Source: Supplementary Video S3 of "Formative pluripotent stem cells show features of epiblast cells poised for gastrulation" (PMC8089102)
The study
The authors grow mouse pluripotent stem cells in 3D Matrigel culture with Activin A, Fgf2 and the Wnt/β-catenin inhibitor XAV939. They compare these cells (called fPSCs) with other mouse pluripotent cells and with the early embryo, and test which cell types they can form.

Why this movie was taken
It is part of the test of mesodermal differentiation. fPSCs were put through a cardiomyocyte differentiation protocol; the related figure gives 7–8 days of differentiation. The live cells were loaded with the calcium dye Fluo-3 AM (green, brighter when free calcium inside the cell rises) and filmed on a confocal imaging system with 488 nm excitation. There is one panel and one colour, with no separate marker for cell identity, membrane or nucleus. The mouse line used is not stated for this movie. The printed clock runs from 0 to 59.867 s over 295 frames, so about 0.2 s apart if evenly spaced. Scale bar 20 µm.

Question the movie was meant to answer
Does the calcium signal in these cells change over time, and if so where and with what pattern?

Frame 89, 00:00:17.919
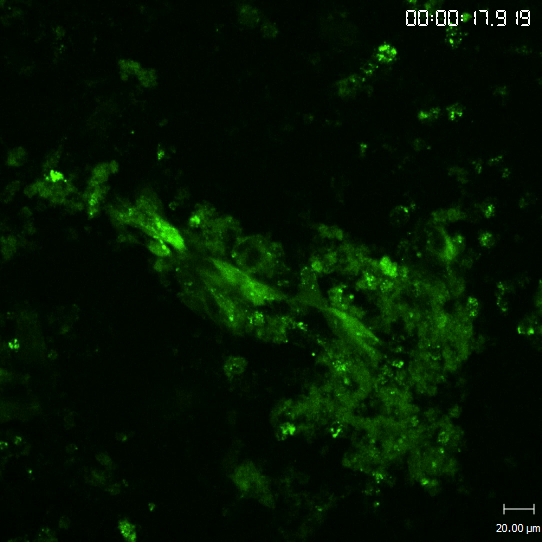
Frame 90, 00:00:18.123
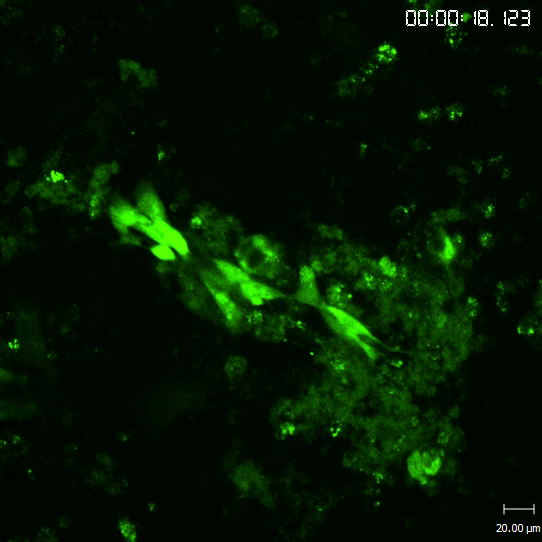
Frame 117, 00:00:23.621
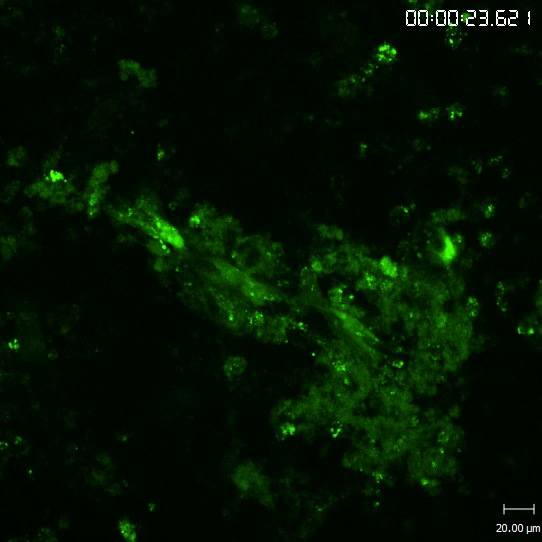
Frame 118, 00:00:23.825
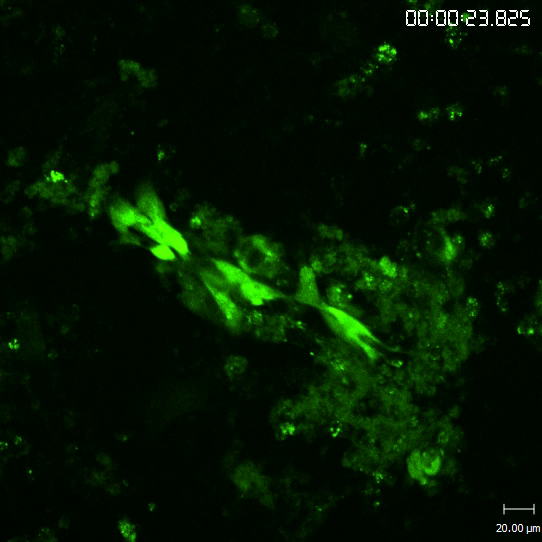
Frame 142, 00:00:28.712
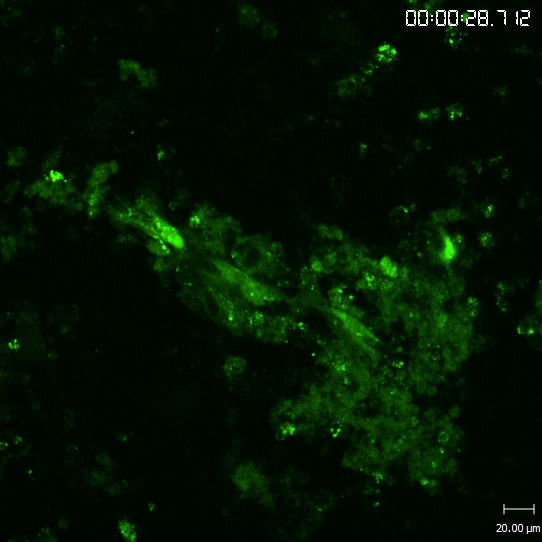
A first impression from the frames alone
Early network beats seem to pull the crescent cell's next flash forward, so the two may reset each other. Seen in frames, from flash times in the notes: between ordinary beats the crescent cell's flashes are often about 1.4 s apart (22.196, 23.621, 25.046 s). Around early network beats its flash comes sooner, about 0.8 s after the previous one at 18.123 s, about 1.0 s at 26.06 s and only about 0.5 s near 55.6 s, where the next gap stretches to about 1.7 s. Before beats ending long rests it instead fires just ahead of the arm (23.621, 28.712, 42.763 s). Twice its ordinary gap, about 2.85 s, lies close to the network's common long cycle. Inference: the crescent cell may pace or help trigger late beats, while early arm beats advance it. Shifted timing is stronger evidence for interaction than the mere count of two flashes per beat, but a common hidden driver remains possible.

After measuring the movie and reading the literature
One cell flashes twice per neighbouring heart beat
In one young colony of stem-cell-derived heart cells, a single cell flashed with calcium twice for each beat of a nearby strand, and when the strand beat early the cell's next flash usually came early too; whether the cell can also set off the strand is not shown.

Two tests first. Whether the crescent cell triggers late arm beats was checked with arm age held fixed, and the effect went away: 9 beats soon after a crescent flash against 7.15 expected, of 17 (z=1.0). The decisive experiment, pacing the arm or removing the cell, cannot be done on a movie.

What is seen is a tight 2:1 rhythm between one cell and one strand. The crescent cell, about 80 µm from the strand's lower-right cell by the scale bar, flashed 46 times in 60 s while the arm gave 23 full beats and one small extra beat. All 24 beats had their own crescent flash within -0.36 to +0.20 s, and 21 of 22 intervals between full beats held exactly one solo flash; the exception held the extra beat. No shifted or shuffled record matched the pairing.

The order is not fixed. In whole frames the arm leads 8 beats, the crescent 9, and 7 share a frame; both orders can be seen by eye.

When the arm beats early, the crescent's next flash comes early too. Flashes 0.35-1.1 s after the last one occurred 10 times in 2.2 s just after an arm beat and once in 28.5 s otherwise, and the contrast holds within age bands. Requiring the arm to be strictly earlier in whole frames still leaves 7 of 31 against 7 of 140. The result weakens with 50 ms jitter (7.1 against 4.1) and nearly vanishes with the late-rising bottom cell as reference (6 against 5), so the direction of cause is an inference.

Crescent-first beats occur only when the arm is late (2.70 s or more). That is what two-way triggering predicts, but also what two clocks restarted by the same beat would give. A simple simulation favours two-way coupling (0 or 1 failures in 31% of runs against 0.8%), yet it was built from the same data. A driver out of plane remains possible; edge cells show partial rhythms of their own. The route, electrical or by stretch, is untested.

One correction: the crescent has no single 1.4 s period. Gaps are about 1.5-1.6 s after a beat and 1.2 s before a crescent-first beat, and the long gap near 56 s is ordinary.

The paper reports only typical transients and three stills. Resetting and 2:1 locking of heart cells are known, so this is one spontaneous example of a known kind.

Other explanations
1. One-way, arm to crescent only (35%, part of the 75%). For: age-matched reverse test null; arm looks automatic, with a small late-diastolic rise. Against: the simulation rarely keeps the alternation.
2. Hidden common driver with 2:1 block into the arm and variable delay (22%). For: edge cells show their own partial locking (16 and 11 events); 6-7 of 24 beats share a frame. Against: order reverses, with lag falling as arm interval lengthens (rho -0.71); no other cell was seen flashing with solo flashes, though only one plane was imaged.
3. Stretch from arm contraction: the mass moves with beats. This is a route for coupling, not separable here.
4. Chance overlap of independent rhythms (<1%): 0 of 2000 shifts, 0 of 5000 shuffles.
5. Motion, bleed-through or splice artefact (about 2%): flash size is similar with and without arm beats, no duplicates, order reverses.

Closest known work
Nearest: PMC12900431 (opened): phase response curves of light-stimulated human iPSC-cardiomyocyte spheroids, locking zones including 2:1, and a two-pacemaker parasystole model. Same: a heart-cell oscillator reset by another source. Left as new: only a spontaneous example, one cell beside a strand in a mouse fPSC colony.
PMC13134431 (opened): review of mutual entrainment and phase resetting in the sinoatrial node. Same principle, different tissue.
PMC3123623 (opened): cardiomyocytes joined by fibroblasts; slower conduction and sometimes lost synchrony; delays are milliseconds, not 0.1-0.4 s.
PMC8178324 (opened): joined clusters synchronise at a longer interval; the passages read report no 2:1.
PMC4710702 (opened, passages only): regional Ca2+ synchrony in iPSC-cardiomyocyte clusters.
PMC1193160 (Jalife 1984; could not be opened), known only as a citation. PMC9780451 (abstract only): sinoatrial cells of different rates.

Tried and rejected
Crescent triggering late arm beats: p=0.03 unmatched, gone when arm age is matched. Order count 9/9/6 replaced by 8/9/7: the extra beat had been scored on the previous beat's tail. An onset search in a check was contaminated by the preceding solo flash and is not used. A single 1.4 s crescent period and a compensatory pause near 56 s. Change of spread direction within the arm (not found). Spot at (228,270) as driver (noisy, no clear flash). Locking between colonies in S2 (none significant). Correlations among lag-selected beats and the 0.90 slope are partly built in by selection and carry no weight.

